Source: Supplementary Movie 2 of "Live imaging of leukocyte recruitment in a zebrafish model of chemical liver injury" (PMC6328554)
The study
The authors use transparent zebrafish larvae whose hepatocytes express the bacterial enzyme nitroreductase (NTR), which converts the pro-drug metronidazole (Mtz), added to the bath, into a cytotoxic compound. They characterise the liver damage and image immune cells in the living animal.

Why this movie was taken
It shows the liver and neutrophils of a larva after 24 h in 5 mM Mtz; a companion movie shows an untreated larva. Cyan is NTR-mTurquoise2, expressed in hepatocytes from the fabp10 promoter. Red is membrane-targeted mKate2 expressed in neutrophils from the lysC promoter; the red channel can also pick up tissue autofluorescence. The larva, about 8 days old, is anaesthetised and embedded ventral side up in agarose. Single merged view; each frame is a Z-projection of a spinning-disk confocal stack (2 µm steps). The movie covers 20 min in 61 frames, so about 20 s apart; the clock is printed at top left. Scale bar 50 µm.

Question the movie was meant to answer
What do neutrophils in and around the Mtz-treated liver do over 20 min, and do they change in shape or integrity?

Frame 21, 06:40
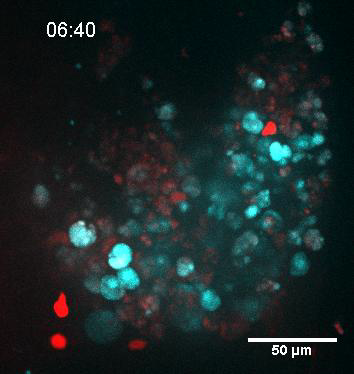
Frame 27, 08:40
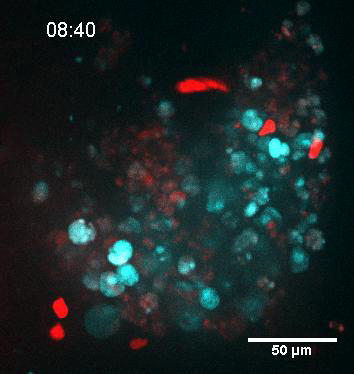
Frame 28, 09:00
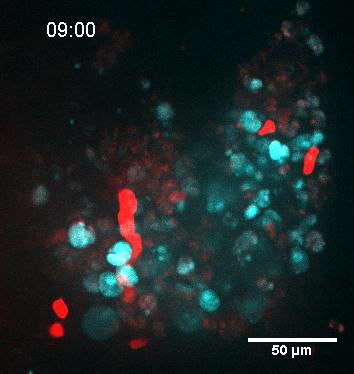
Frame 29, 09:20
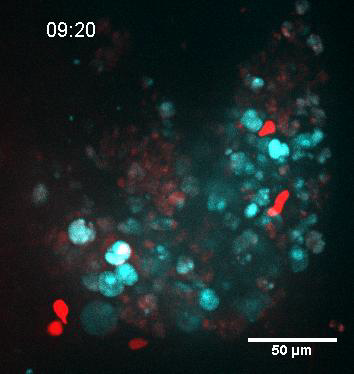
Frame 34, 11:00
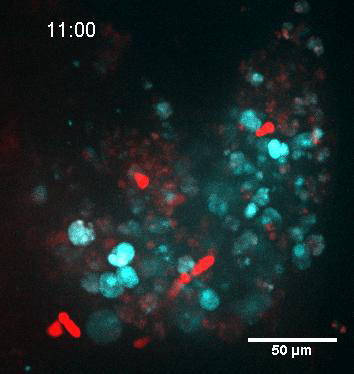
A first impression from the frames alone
Polarity reversal and onset of crawling follow the neighbour's closest approach. For about 7 min the upper cell holds its process pointing away from its neighbour and does not migrate. The neighbour creeps closer, to about 13 µm by 08:40, and the process is withdrawn. At 09:20 a new process emerges on the opposite side, alongside the neighbour, and by 11:00 the cell is crawling past it. The notes treat approach and crawling separately; their order suggests that contact or a short-range signal reset the front. One case cannot exclude coincidence.

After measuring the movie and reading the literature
A parked neutrophil reverses as its neighbour approaches
Beside a damaged zebrafish liver, one parked immune cell pulled in its arm, grew a new one on the other side while a second cell moved up to it, and crawled past; this followed only 1 of the 4 approaches we could score, so whether the neighbour caused it is unknown.

The tests that would settle cause cannot be run here: there are no z-stacks, no polarity or signal reporter, and too few encounters. The two I could run are weak and do not favour a neighbour effect. Of 4 approaches scored in the two neutrophil movies, only this one was followed by a clear reversal. A tip detector flagged re-aiming in 1 of 41 cell-frames within 5 µm of another cell, 2 of 95 at 5-10 µm (one is this event), and 9 of 253 beyond 10 µm.

What is seen. Two bright neutrophils sit off the lower-left edge of the damaged liver. From 01:00 to 08:20 the upper cell stays put with one process pointing away from its neighbour (71-89°, reach 8.9 ± 0.9 µm). The round neighbour then moves about 7 µm toward it, drift-corrected. The edge gap falls from 9.0 µm at 07:20 to 3.9 at 08:40 and 1.3 at 09:20, while the process shortens from 9.1 to 5.7 µm and the cell rounds. At 09:20 a new process appears on the neighbour's side, and by 11:00 the cell is crawling past. Four thresholds agree.

Two details correct the first reading. Closest approach is later than 08:40, and withdrawal begins around 07:40, before contact. The new front points near the neighbour, the reverse of contact inhibition in fly hemocytes.

What is untested is the cause. Spontaneous repolarisation is my best account (about 50%), with an attractant from the neighbour at 25% and a shared trigger at 15%. Evidence against my own choice is real. By eye only one of the nine far flags is a clear reversal and two are plausible, all in the untreated movie. The cell's first-minute re-aiming, which I had used as an isolated control, happened 7-12 µm from the neighbour. An earlier centroid-based rate counted this pair's own movement and merged cells, and is withdrawn. Against an attractant, reach did not follow the gap while the cell was parked. The neighbour's softer edge leaves a depth difference possible.

The paper counts neutrophils and, in the text, figures and supplement I read, does not describe polarity or encounters. Its nearest relative in print is reversal of weakly polarised neutrophil-like cells; contact signalling at zebrafish wounds stops cells rather than releasing them. What remains is one well-documented event. Scoring many approaches at 5-10 µm in 3D against time-matched isolated cells would decide.

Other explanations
1. Short-range attractant from the neighbour, or mutual attraction (about 25%). For: withdrawal starts at a 6-9 µm gap; the new front is 33° off the neighbour's direction; the neighbour also protrudes. Against: 3 of 4 approaches gave no reversal; no coupling of reach to gap while parked (frame-to-frame Spearman 0.05, p = 0.84; levels 0.37, p = 0.11; the 0.67 over f4-28 comes from the event itself); the cell crawls past and leaves.
2. Shared outside trigger: tissue cue, flow, movement (about 15%). For: both cells change in the same minute; red area elsewhere surges at f27-30 (848, 1,621, 443, 1,155 px against about 200) as bright streaks cross the liver. Against: withdrawal begins at f24, before the surge; drift steps are no larger than earlier.
3. Contact-induced reset or contact inhibition (about 5%). Against: withdrawal precedes contact; the cell withdraws the process facing away and extends toward the neighbour.
4. Different depths (about 5%): would make the approach only apparent. For: the neighbour's left edge is softer (2.2-2.6 vs 1.3-1.6 µm, f24-30). Against: the cells bend round each other with a dim seam for most of about 3 min, though the seam is nearly lost at f33. Not testable in a Z-projection.

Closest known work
Nearest: PMC8595366 (opened, passages): neutrophil-like HL60 cells reverse front and rear on receptor stimulation, weakly polarised and slow cells most easily. Same: a slow cell reverses. Differs: optogenetic stimulus, channels, no neighbour. Left as new: one in-vivo reversal in step with a neighbour's approach, cause untested.
PMC7372224 (opened, passages): zebrafish neutrophils pass calcium signals on contact at wounds and decelerate abruptly. Differs: here a cell starts moving, before contact.
PMC8298094 (opened, passages): a rounded, still pioneer neutrophil becomes a swarm centre. Differs: here the round cell itself moved up and no swarm formed.
PMC4398973 (opened, passages): fly hemocytes retract at the contact and protrude away. Differs: opposite polarity.
PMC7220926 (search opening only; not opened): neutrophil pairs take alternate capillary branches; a lead only.

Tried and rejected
Withdrawn: my centroid-based rates (16 turns and 6 onsets in 369 far cell-frames). On checking, all 4 'far turns' in this movie are movement of this same pair, its 'far onset' is a blob of two merged cells, and several Movie 1 items are round, fading or edge-cut cells. Replaced by the tip detector and approach count of a check, inspected by eye.
Rejected: drift, threshold bloom, duplicate frames, graded coupling of reach to gap.
A further contact in this movie (right side, f46-61) merges for about 4.5 min and gives no readable reversal; it and other merging cells were not among the 4 scored approaches. Depth and signalling could not be tested.

